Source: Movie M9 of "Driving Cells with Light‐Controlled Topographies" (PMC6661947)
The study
The authors make arrays of light-responsive azopolymer micropillars (square 4 µm cross-section, 1.3 µm tall) on glass-bottom dishes. Projected 532 nm laser light elongates pillars along the local laser polarization, so chosen regions acquire a chosen texture. They test how cells behave on these substrates.

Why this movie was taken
It belongs to the time-lapse set on MDA-MB-231 human breast cancer cells. Cells were seeded on undeformed pillars, left to adhere, and the pillars were then deformed with a hyperbolic, azimuthal or linear profile (which one is used here is not certain); filming began about 24 h after deformation. Green is most likely the fluorescent-protein nuclear label used for tracking; red is most likely pillar autofluorescence. Single panel; pillars outside the illuminated region were not deformed. Printed clock 0.00 to 43.47 h, 190 frames, so about 14 min per frame. Scale bar 50 µm.

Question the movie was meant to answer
How do individual cells move over time on the patterned substrate, and does their movement bear any relation to the local pillar deformation?

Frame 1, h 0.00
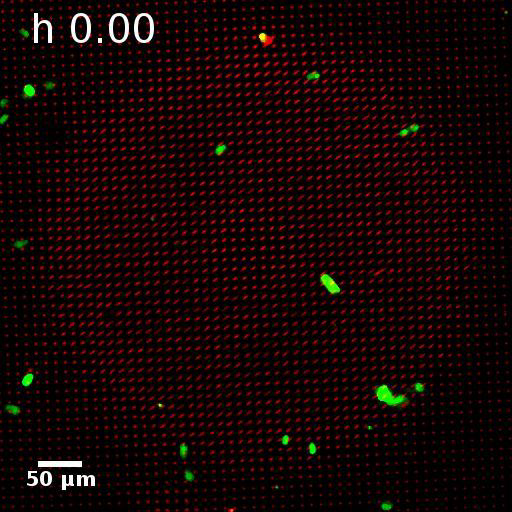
MDA-MB-231 cells are mesenchymal-like breast cancer cells that crawl largely as individuals. From other work, actin polymerization pushes protrusions forward, integrin adhesions grip the surface, and actomyosin contraction pulls the nucleus and rear along. Aligned topography biases this cycle because adhesions and actin fibres mature best along its long axis, a process called contact guidance, shown in this cell line on aligned ridges [PMC5394287]. Here the azopolymer pillars supply that cue, and the nuclear label reports where each cell body goes, while protrusions and adhesions remain unseen. The test is whether cells travel preferentially along the local pillar axis; such a cue would bias orientation without dictating which way along it a cell goes.

The cells start sparse, roughly twenty labelled nuclei, so most can move with few neighbours in contact. Pillars across a broad, roughly round region are stretched along one diagonal, about 40° from horizontal throughout, which fits a linear profile best, and the surrounding dot-like pillars offer an internal control. One nucleus in the upper half of the pattern lies along the pillars. The large, bright object near the centre lies nearly across them, but it also shines with the pillars in their own channel, more strongly than the nuclei do, so it is probably debris. A close pair at the pattern's edge could be recent daughters or chance neighbours, and the bright clump lower down probably contains several cells. A single frame cannot yet reveal guidance.

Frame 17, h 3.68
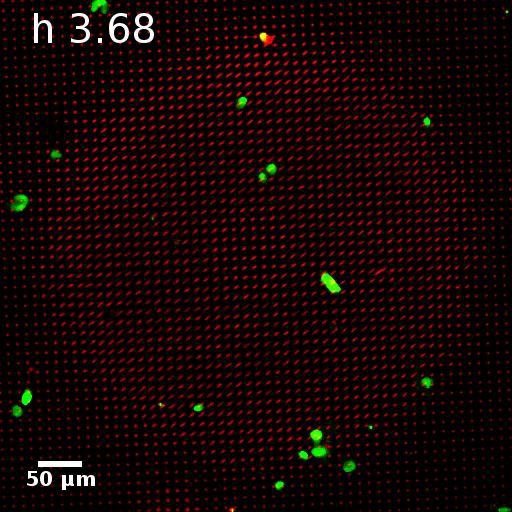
The MDA-MB-231 cells are actively migrating on the stretched pillars, and two long paths run loosely along the pillar axis. The inner partner of the pair at the pattern's edge crosses about 170 µm (roughly 45 µm/h) toward the interior, while its partner wanders near the edge with little net progress. The uppermost cell on the pattern lingers for about an hour and a half, then also travels down the diagonal. Both paths are about 20° shallower than the pillars, so the cue is followed imperfectly. A third cell first moves down-left, pauses, then turns back to meet the first. That fits a cue without a preferred direction, probably with Rac-driven protrusion switching ends, though chance turning is possible.

The lower clump resolves into a round cell and one stretched along the pillars; both leave abruptly after 2.99 h, probably joining the group below, perhaps after rear adhesions released. Cells off the pattern move too, so the pillars are not needed for motility.

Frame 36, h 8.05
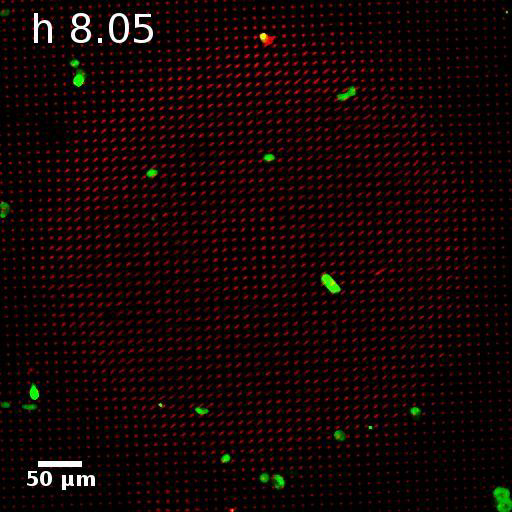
Several MDA-MB-231 cells in the upper pattern keep using the pillar diagonal as a two-way track, which strengthens the case for contact guidance. The uppermost cell continues down the diagonal for about 130 µm, averaging roughly 30 µm/h. The central pair moves the opposite way and separates. Its lead cell meets one arriving from the pattern's edge, and the newcomer appears to reverse and join it up the diagonal, their nuclei aligned with the pillars by 8.05 h. The cell left behind turns back down the axis. Contact may have redirected some of these cells, probably by suppressing protrusion where they touched, so neighbours and topography cannot be fully separated.

Guidance is not absolute. One lower cell goes out beyond the pattern's margin and returns almost to its start, so net displacement would hide its motility. Another lingers near the lower-right edge, then drifts steeply downward, well off the pillar axis. The lower group stays compact until about 6.7 h, then loosens as its cells disperse, consistent with weak, transient cohesion.

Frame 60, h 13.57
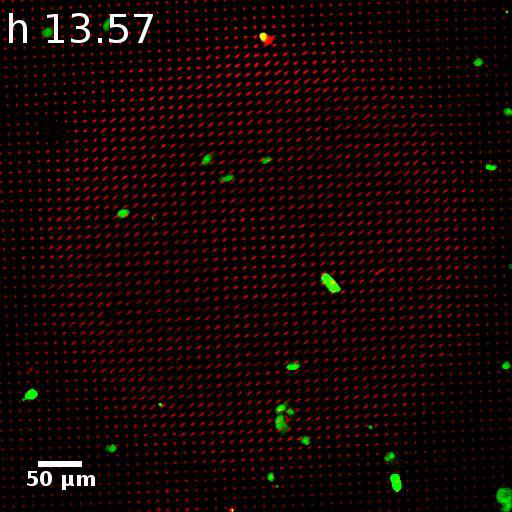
The upper MDA-MB-231 population gains a cell, most likely by division, while its cells keep travelling both ways near the pillar axis. The central nucleus is single at 8.97 h and is replaced one frame later, at 9.20 h, by two nuclei of about half its area. These touch again, then lie about 70 µm apart by 10.81 h. The daughters probably respread and repolarize away from each other. One then turns back, so their separation is not fixed.

The aligned upper pair splits. One cell runs about 175 µm down the diagonal by 12.65 h (nearly 50 µm/h), slightly shallower than the pillars, then reverses. The other leaves the pattern and crosses undeformed pillars almost horizontally, as expected if guidance weakens there, though one path cannot prove it. The leftmost cell drifts down-left, then lingers from 10.81 h with its nucleus often aligned: orientation persists without travel.

Guidance remains leaky: a lower cell climbs across the pillars, then moves nearly sideways for about 120 µm. Below it, the dispersing cells regroup, suggesting that contacts reform as readily as they break. Off the pattern, a bright body more than twice the size of a nucleus arrives from the lower edge at 13.11 h beside a crawling cell; it is probably a rounded or poorly attached cell or a small aggregate.

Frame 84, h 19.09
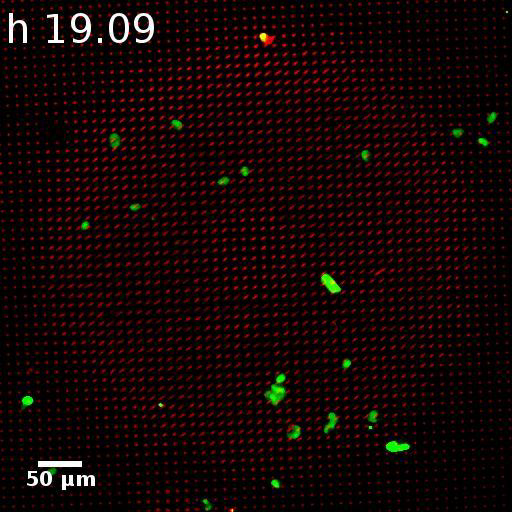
The MDA-MB-231 population is growing while it migrates. The cell that had lingered at the left of the pattern is single at 15.41 h and two small nuclei by 16.10 h, most likely a division. The daughters separate to about 60 µm near the pillar axis, then hold that spacing, as if the topography biases their respreading without keeping them moving.

The three upper cells converge by 14.49 h, then string out along the diagonal. From 17.25 h the lead cell covers about 105 µm (nearly 60 µm/h): it first climbs shallowly, then runs almost sideways, so its fastest run follows the pillars poorly. Two stay behind in line. Contact may again have helped send it off.

Two cells weaken a strict guidance reading: they enter from undeformed pillars at the upper left and travel down-right, nearly across the stretched axis. Persistent polarity can probably override this cue.

The lower group spreads upward by 17.25 h, several nuclei aligned with the pillars, then partly reclumps by 19.09 h. The bright body beside it climbs about 110 µm from the margin by 16.79 h, then falls back about 60 µm, changing repeatedly between rod-like, two-lobed and round without separating. Such tumbling suggests weak attachment rather than ordinary mitosis.

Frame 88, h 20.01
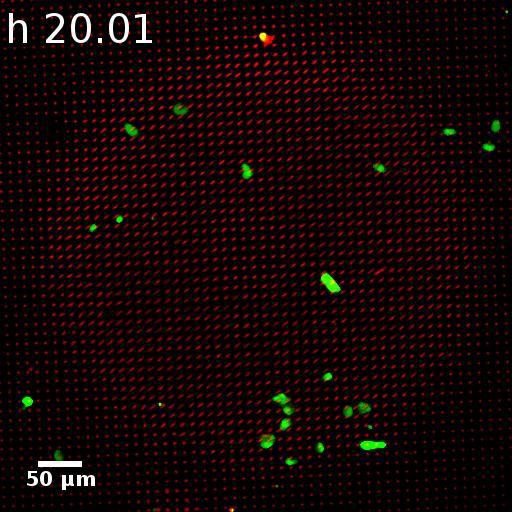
The MDA-MB-231 cells mostly rearrange their contacts this hour, with little long-range travel. At the left of the pattern, the presumed daughters no longer hold their spacing: they close from about 60 to 30 µm, mainly because the upper one comes back down the pillar axis. The two trailing central cells also meet, one travelling about 25 µm up the diagonal to its neighbour, but their touching nuclei then stack across the pillars. Probably the topography channels the approach, while contact disturbs alignment.

The lower clump loosens into a short chain, and a touching pair beside it splits along the axis by 19.32 h; its upper member soon joins another neighbour. This keeps cohesion weak and transient.

The two upper-left entrants stop advancing across the axis and shift slightly upward, so their persistence was limited. The bright two-lobed body drifts nearly 30 µm sideways, still without separating, as a weakly attached cell or aggregate might.

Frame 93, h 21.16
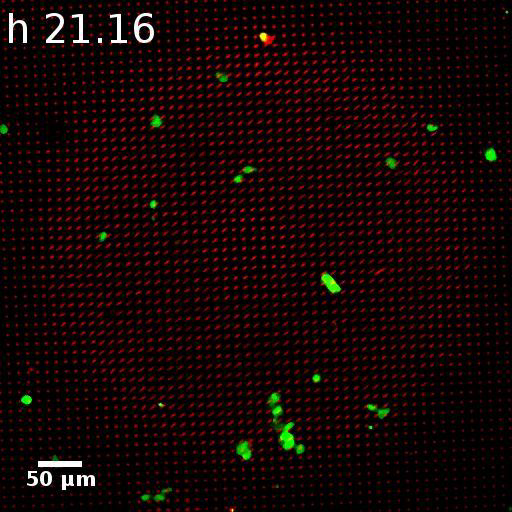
The two upper-left MDA-MB-231 entrants turn onto the pillar axis, supporting contact guidance over their earlier cross-axis persistence. The farther one climbs about 60 µm up the diagonal (roughly 50 µm/h), and the other covers about 30 µm at a shallower angle. Their polarity was probably re-biased after the stall, though two cells cannot exclude chance.

The presumed daughters reopen to about 70 µm, mainly because the upper one reverses and runs up the axis while its sister drifts slightly across it. The touching central pair re-stacks along the pillars by 20.93 h, so contact disturbed their alignment only temporarily. Outside the pattern, two cells near the right edge meet at 20.24 h, and their nuclei overlap into a single two-lobed, then rounder, shape.

The bright two-lobed body shifts sideways, then between 20.47 and 20.70 h apparently becomes one round body almost 50 µm away, beside the lower group. That is too abrupt for ordinary crawling here; detachment and recoil or sliding is more likely. Neighbours then gather around it in a chain across the pillars, where contact appears to outweigh guidance.

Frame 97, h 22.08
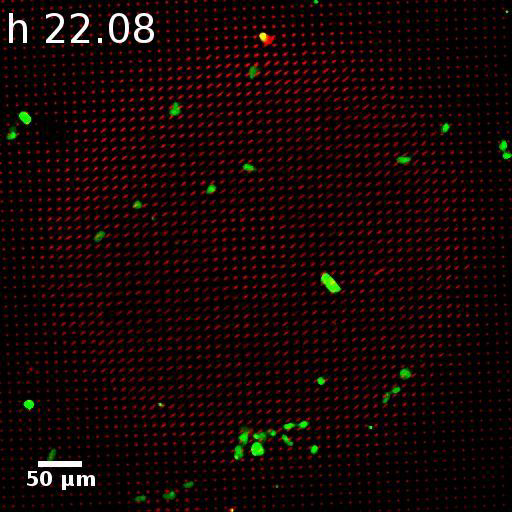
The lower MDA-MB-231 group breaks its cross-axis chain and reopens as a loose row closer to the pillar axis, so contact overrode guidance only briefly. The group stays compact until 21.85 h, then rearranges within one frame. Its bright round body shifts about 35 µm, again too abrupt for steady crawling; a poorly attached cell pulled by neighbours would fit.

The touching central pair separates to about 50 µm along the pillars. The lower cell covers over 20 µm by 21.39 h, then slows, as rear-adhesion release followed by ordinary crawling might produce. Of the upper-left entrants, one keeps climbing the diagonal while the other veers nearly sideways. The lower-right pair merges, moves up more steeply than the pillars, and by 22.08 h its elongated nucleus has become two smaller, equal ones lying along the pillar axis. This is probably a division on the pattern.

Outside the pattern, the overlapped pair near the right edge comes apart at 21.39 h as two full-sized nuclei, so it is a parting of neighbours and not a division. The three bottom cells also string out diagonally on undeformed pillars, a warning that such alignment can arise without the stretched texture.

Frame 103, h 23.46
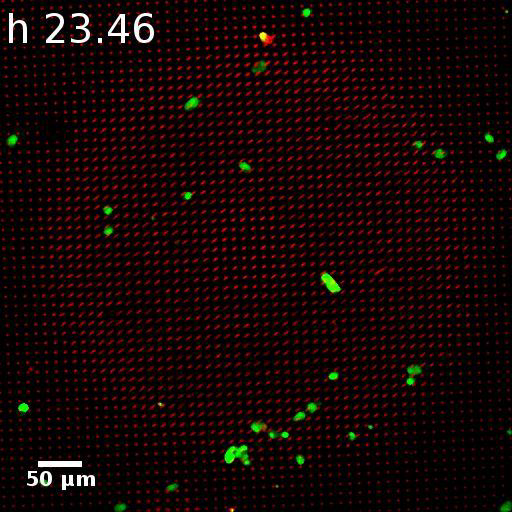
The MDA-MB-231 cells show guidance most clearly where two of them part, while several encounters cut across the texture. The two small nuclei at the lower right, presumably sisters, separate to about 90 µm along the pillar axis: the lower cell runs nearly 60 µm down the diagonal, mostly after 23.00 h, while its partner climbs to join the large-nucleus cell above. Postmitotic respreading along the pillars would fit, and fast rear release could explain the late spurt.

At the left, the presumed daughters close from about 55 to 25 µm, mostly in one step after 23.00 h, and end stacked across the pillars. Two upper-right cells also converge, one travelling nearly sideways, and end side by side off-axis.

The lower group recompacts until 23.23 h, then partly opens, but two members leave early and turn onto the pillar diagonal. One upper-left entrant climbs to the bright object above the pattern and turns back. Outside the pattern, the parted nuclei near the right edge touch again, then reopen to about 25 µm, as neighbours repeatedly in contact would.

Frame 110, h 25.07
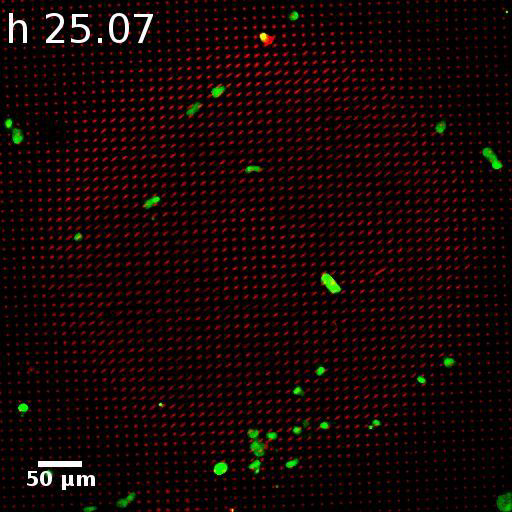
The MDA-MB-231 cells show contact and topography working in sequence: encounters disturb alignment briefly, then many partners separate along the pillars. At the left, the stacked presumed daughters slip past each other. One moves down-left while its sister climbs to meet the lower central cell, leaving the daughters nearly 90 µm apart by 25.07 h. That meeting ends with the touching nuclei in line with the pillars.

The entrant that had turned back near the bright object returns about 65 µm down the diagonal (roughly 70 µm/h). It meets its partner side by side at 24.38 h, and the pair re-stacks along the pillars and separates. The lower-right pair also opens to about 65 µm along the axis, then partly closes. Local repolarization, with adhesions favoured along each pillar, could explain these two-way moves.

Exceptions persist. One upper-right cell apparently runs sideways off the pattern to join the right-edge pair. The lower group fuses into a curved chain at 24.38 h and breaks by 24.61 h, while its bright round body moves away early, then stays nearly still.

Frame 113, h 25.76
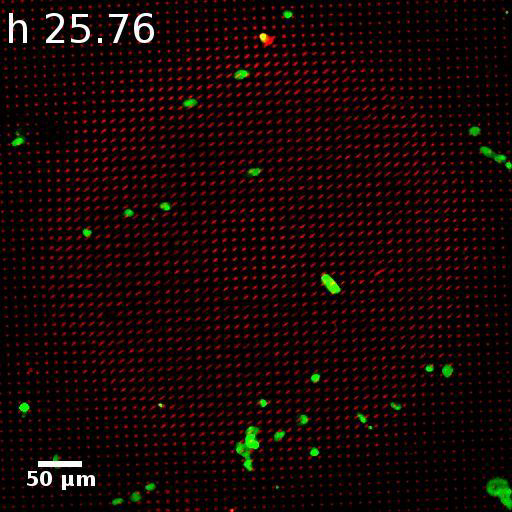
The MDA-MB-231 cells again separate near the pillar axis in places, but contact breakup does not enforce it. The upper pair reopens from about 35 to 65 µm, mainly because its leading cell climbs about 30 µm up the diagonal, mostly before 25.53 h. At the left, the touching partners hold until 25.30 h, then separate by about 40 µm, noticeably shallower than the pillars. Rear-adhesion release followed by repolarization could explain these delayed splits, with topography only biasing the new front.

Below, one cell runs about 40 µm down-left and another climbs the diagonal, while the cell following it travels nearly sideways. The lower-right pair closes to about 20 µm and turns off-axis. The lower group's bright body apparently jumps about 30 µm into the clump after 25.53 h, fitting a weakly attached cell being pulled in.

Outside the pattern, three nuclei now resolve at the right edge, supporting the newcomer's arrival. The bottom cells again line up diagonally on undeformed pillars, limiting what alignment alone can prove.

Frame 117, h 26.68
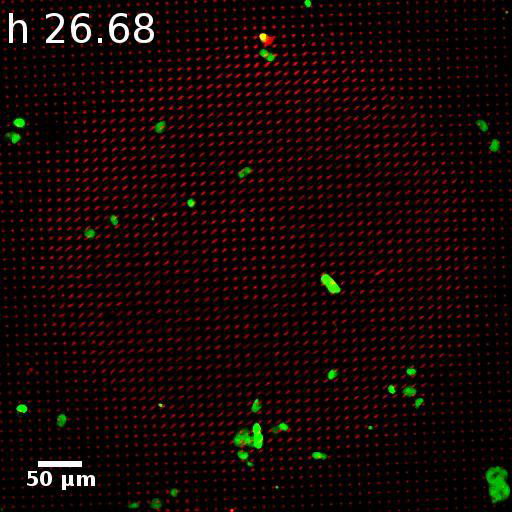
The upper pair of MDA-MB-231 cells gives one of the clearest bidirectional separations so far. Its leading cell climbs about 35 µm up the pillar diagonal while its partner reverses and runs about 45 µm down it, widening the gap from about 65 to 150 µm. Topography probably biases where each front stabilizes adhesions, without choosing which end leads.

At the lower right, the same axis brings cells together. The large-nucleus cell comes about 50 µm down-left and another climbs about 45 µm up-right, while their neighbours move more sideways. By 26.45 h all four form a loose cluster, so guided paths can produce encounters as well as separations.

Exceptions remain: the presumed daughters close to about 30 µm, and the cell above them moves nearly sideways about 25 µm after 26.45 h. One cell beside the lower group is apparently absorbed, though identities blur there. Outside the pattern, the three bottom cells shift sideways together about 25 µm, keeping their row, so coordinated travel needs no stretched pillars.

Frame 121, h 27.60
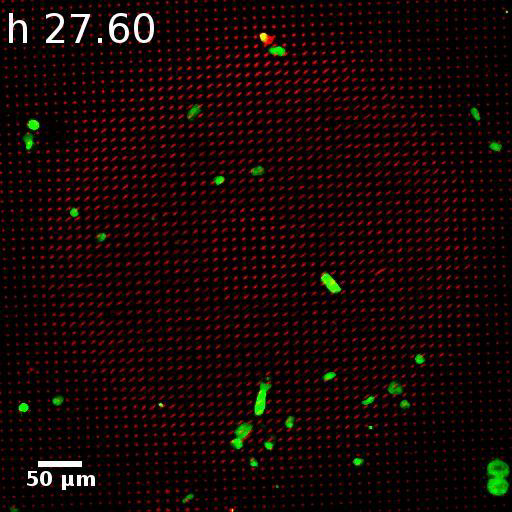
The MDA-MB-231 cells again use the pillar axis as a two-way track. The upper partner reverses and climbs about 40 µm, somewhat shallower than the pillars, while its former leader makes little progress near the bright object; their gap narrows from about 150 to 120 µm. A central cell also climbs about 40 µm, closely along the texture, toward a slower neighbour. Repeated reversals suggest that polarity switches ends while aligned adhesions bias the axis.

The presumed daughters show the limit: they hold until 27.37 h, then abruptly shift in opposite directions across the pillars.

The lower clump loosens by 26.91 h. Its bright body becomes rod-like and moves about 40 µm steeply upward to touch the cell above, half of that after 27.37 h; a neighbour could be pulling it. The lower-right cluster also opens, with one cell moving about 30 µm down-left. Below, another travels about 45 µm almost sideways near the pattern's margin, where guidance is probably weak.

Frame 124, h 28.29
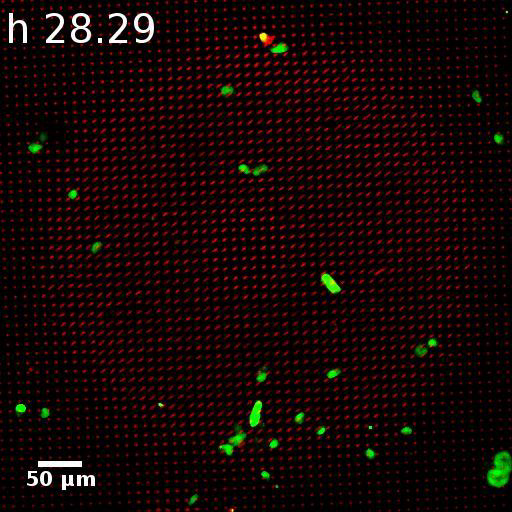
The lower-right MDA-MB-231 cluster breaks apart, and its members leave in different directions. Mostly between 27.83 and 28.06 h, the large-nucleus cell moves about 50 µm up-right, steeper than the pillars, to the cell above. A neighbour runs about 65 µm down-left near the pillar axis (over 90 µm/h), while a third drifts about 30 µm steeply downward. The near-simultaneous start suggests that shared attachments or rear adhesions let go together; topography then fits some escape paths better than others.

The upper partner climbs another 45 µm, somewhat shallower than the pillars, narrowing its gap from about 120 to 75 µm. The central climber reaches its neighbour by 28.06 h, stops, and ends nearly side by side with it, so contact again appears to halt guided travel. The presumed daughters instead separate across the pillars, from about 40 to 65 µm.

The bright rod parts from the cell above and drops about 15 µm back toward the lower group, consistent with the release of a transient tether.

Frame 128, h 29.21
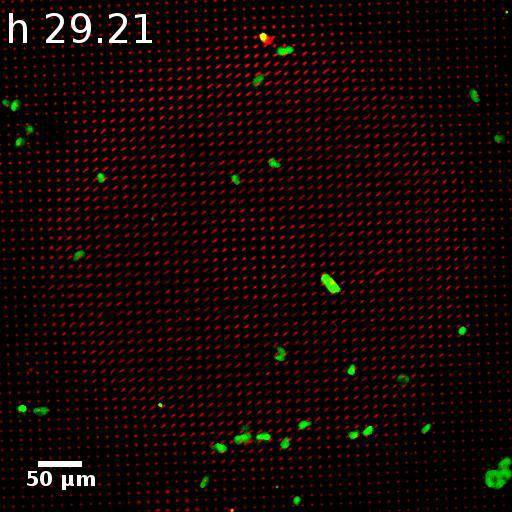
Several MDA-MB-231 neighbours separate in opposite directions near the pillar axis, another case of a shared axis with no preferred end. At the lower right, the large-nucleus cell goes about 40 µm steeply down-left while its partner climbs at a shallower angle, leaving them nearly 90 µm apart along the pillars. The central pair stays side by side until 28.75 h, then opens to almost 50 µm within one frame. The presumed daughters also diverge, the upper running nearly 40 µm up the diagonal, mostly after 28.75 h. Adhesion release could explain each jump. Cells elsewhere move at their usual pace in that frame, so the shared timing is probably chance rather than a disturbance of the whole culture.

The bright rod drops about 30 µm into the lower group, then its nucleus shrinks and dims to resemble its neighbours', perhaps as the cell respreads. That group forms a nearly sideways row. To its right, two cells meet by 28.98 h and end nearly in line with the pillars, but a cell below moves almost 50 µm down-right, across the axis, where pillar stretch is weak.

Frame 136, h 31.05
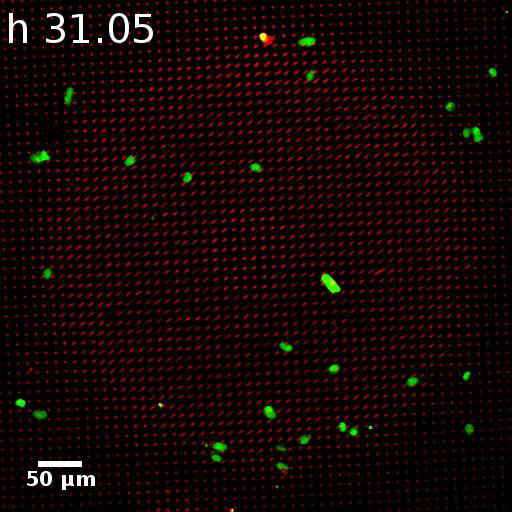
Several MDA-MB-231 cells still travel both ways near the pillar axis. The presumed daughters give the cleanest case: one climbs almost 40 µm while the other runs about 40 µm down-left, widening their gap from about 90 to 160 µm. The lower cell of the upper pair first drops down-left, then reverses by 29.90 h and climbs nearly 80 µm (almost 60 µm/h), shallower than the pillars. Polarity probably switches ends while topography biases the path.

The central pair weakens this reading: one member runs about 50 µm nearly sideways after 30.13 h, and its partner follows partway.

The lower row breaks up, and one member is large, bright and round from 29.90 to 30.82 h, then a smaller nucleus appears about 25 µm up-right by 31.05 h. Mitotic rounding is possible, but no daughter pair appears and the local count does not rise; weakened adhesion followed by respreading fits better. To its right, the recently met pair opens to about 65 µm along the pillars by 29.90 h, but two nuclei end there touching off-axis.

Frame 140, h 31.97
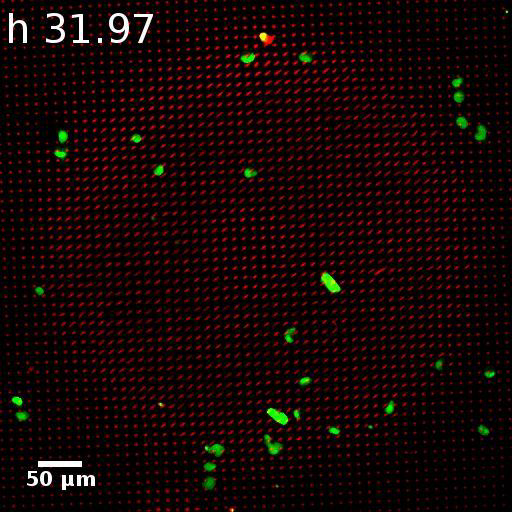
The MDA-MB-231 cells again separate along the pillar axis after contact. The off-axis pair in the lower right splits: one cell climbs about 50 µm up the diagonal at a fairly steady pace, while its former neighbour drops back slightly and then stalls, leaving them about 65 µm apart. Higher up, one cell runs about 35 µm down-left while another climbs a similar distance the opposite way. Steady progress here looks more like renewed front protrusion than rear-adhesion recoil.

The upper presumed daughter climbs about 30 µm by 31.28 h, then drifts back sideways; its sister holds until 31.74 h before moving down-left. The upper leader instead leaves mostly sideways, about 45 µm between 31.28 and 31.51 h.

The lower group's bright nucleus enlarges again and elongates across the pillars by 31.97 h, so the respreading I proposed did not last. Unstable adhesion is likely; mitosis remains possible, but no daughters separate. Outside the pattern, the right-edge cells gather into a chain, with little need for topography.

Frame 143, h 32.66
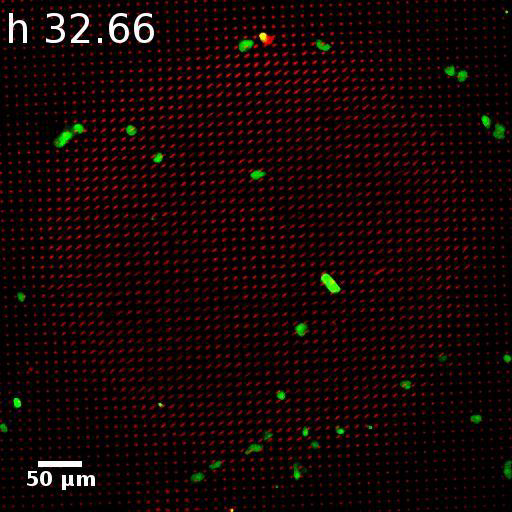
The lower MDA-MB-231 group disperses while its left members settle near the pillar axis. Their vertical stack becomes a diagonal row by 32.20 h and mostly keeps that arrangement, although the pillars are only weakly stretched there. The large bright nucleus persists at 32.20 h, then is gone at 32.43 h, and a smaller round one lies about 45 µm away, which dims by 32.66 h. The local count stays at about eight and no daughter pair appears, which disfavours division. A weakly attached cell releasing and respreading would fit; a body lifting out of focus is also possible.

Higher up, one cell crawls about 30 µm down-left, closely along the texture. At the upper-left margin, a touching pair swings from stacked to in line with the pillars by 32.43 h without separating, so contact does not always disrupt alignment.

Guidance remains partial: the lower cell of the upper pair first moves sideways, then upward, while the leader hardly moves. Outside the pattern, the right-edge chain breaks into two pairs, showing again that contacts loosen without stretched pillars.

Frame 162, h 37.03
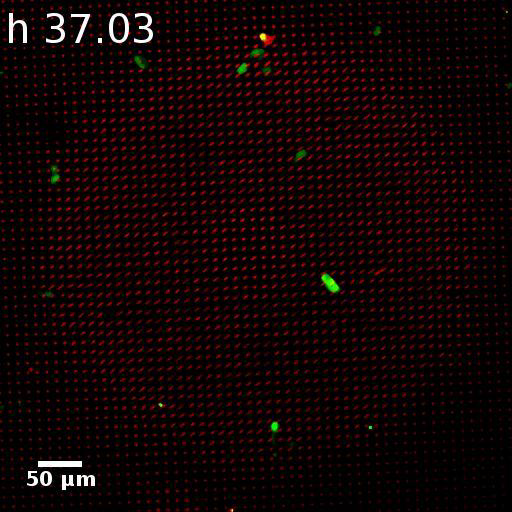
Where MDA-MB-231 cells stay trackable, they keep combining guided runs with aligned pauses. A cell from the left of the pattern climbs about 120 µm by 35.65 h (roughly 40 µm/h), slightly steeper than the pillars, then slows near the bright object. The central cell moves about 40 µm up-right by 34.04 h, then hardly advances while its nucleus lies along the texture. Topography probably still organizes adhesions when net protrusion stalls.

At the upper-left margin, cells gather around a large bright nucleus. One elongates along the pillars by 35.65 h and escapes about 60 µm up the diagonal by 36.34 h; the rest drift down-left. The bright nucleus persists about three hours without daughters, so weak adhesion seems likelier than ordinary mitosis.

Near the top margin, one cell reverses and joins others at the bright object, while another crosses undeformed pillars up-left.

Lower nuclei fade by 37.03 h as the nearby pillars dim, so focus loss probably explains their disappearance better than death or mass departure.

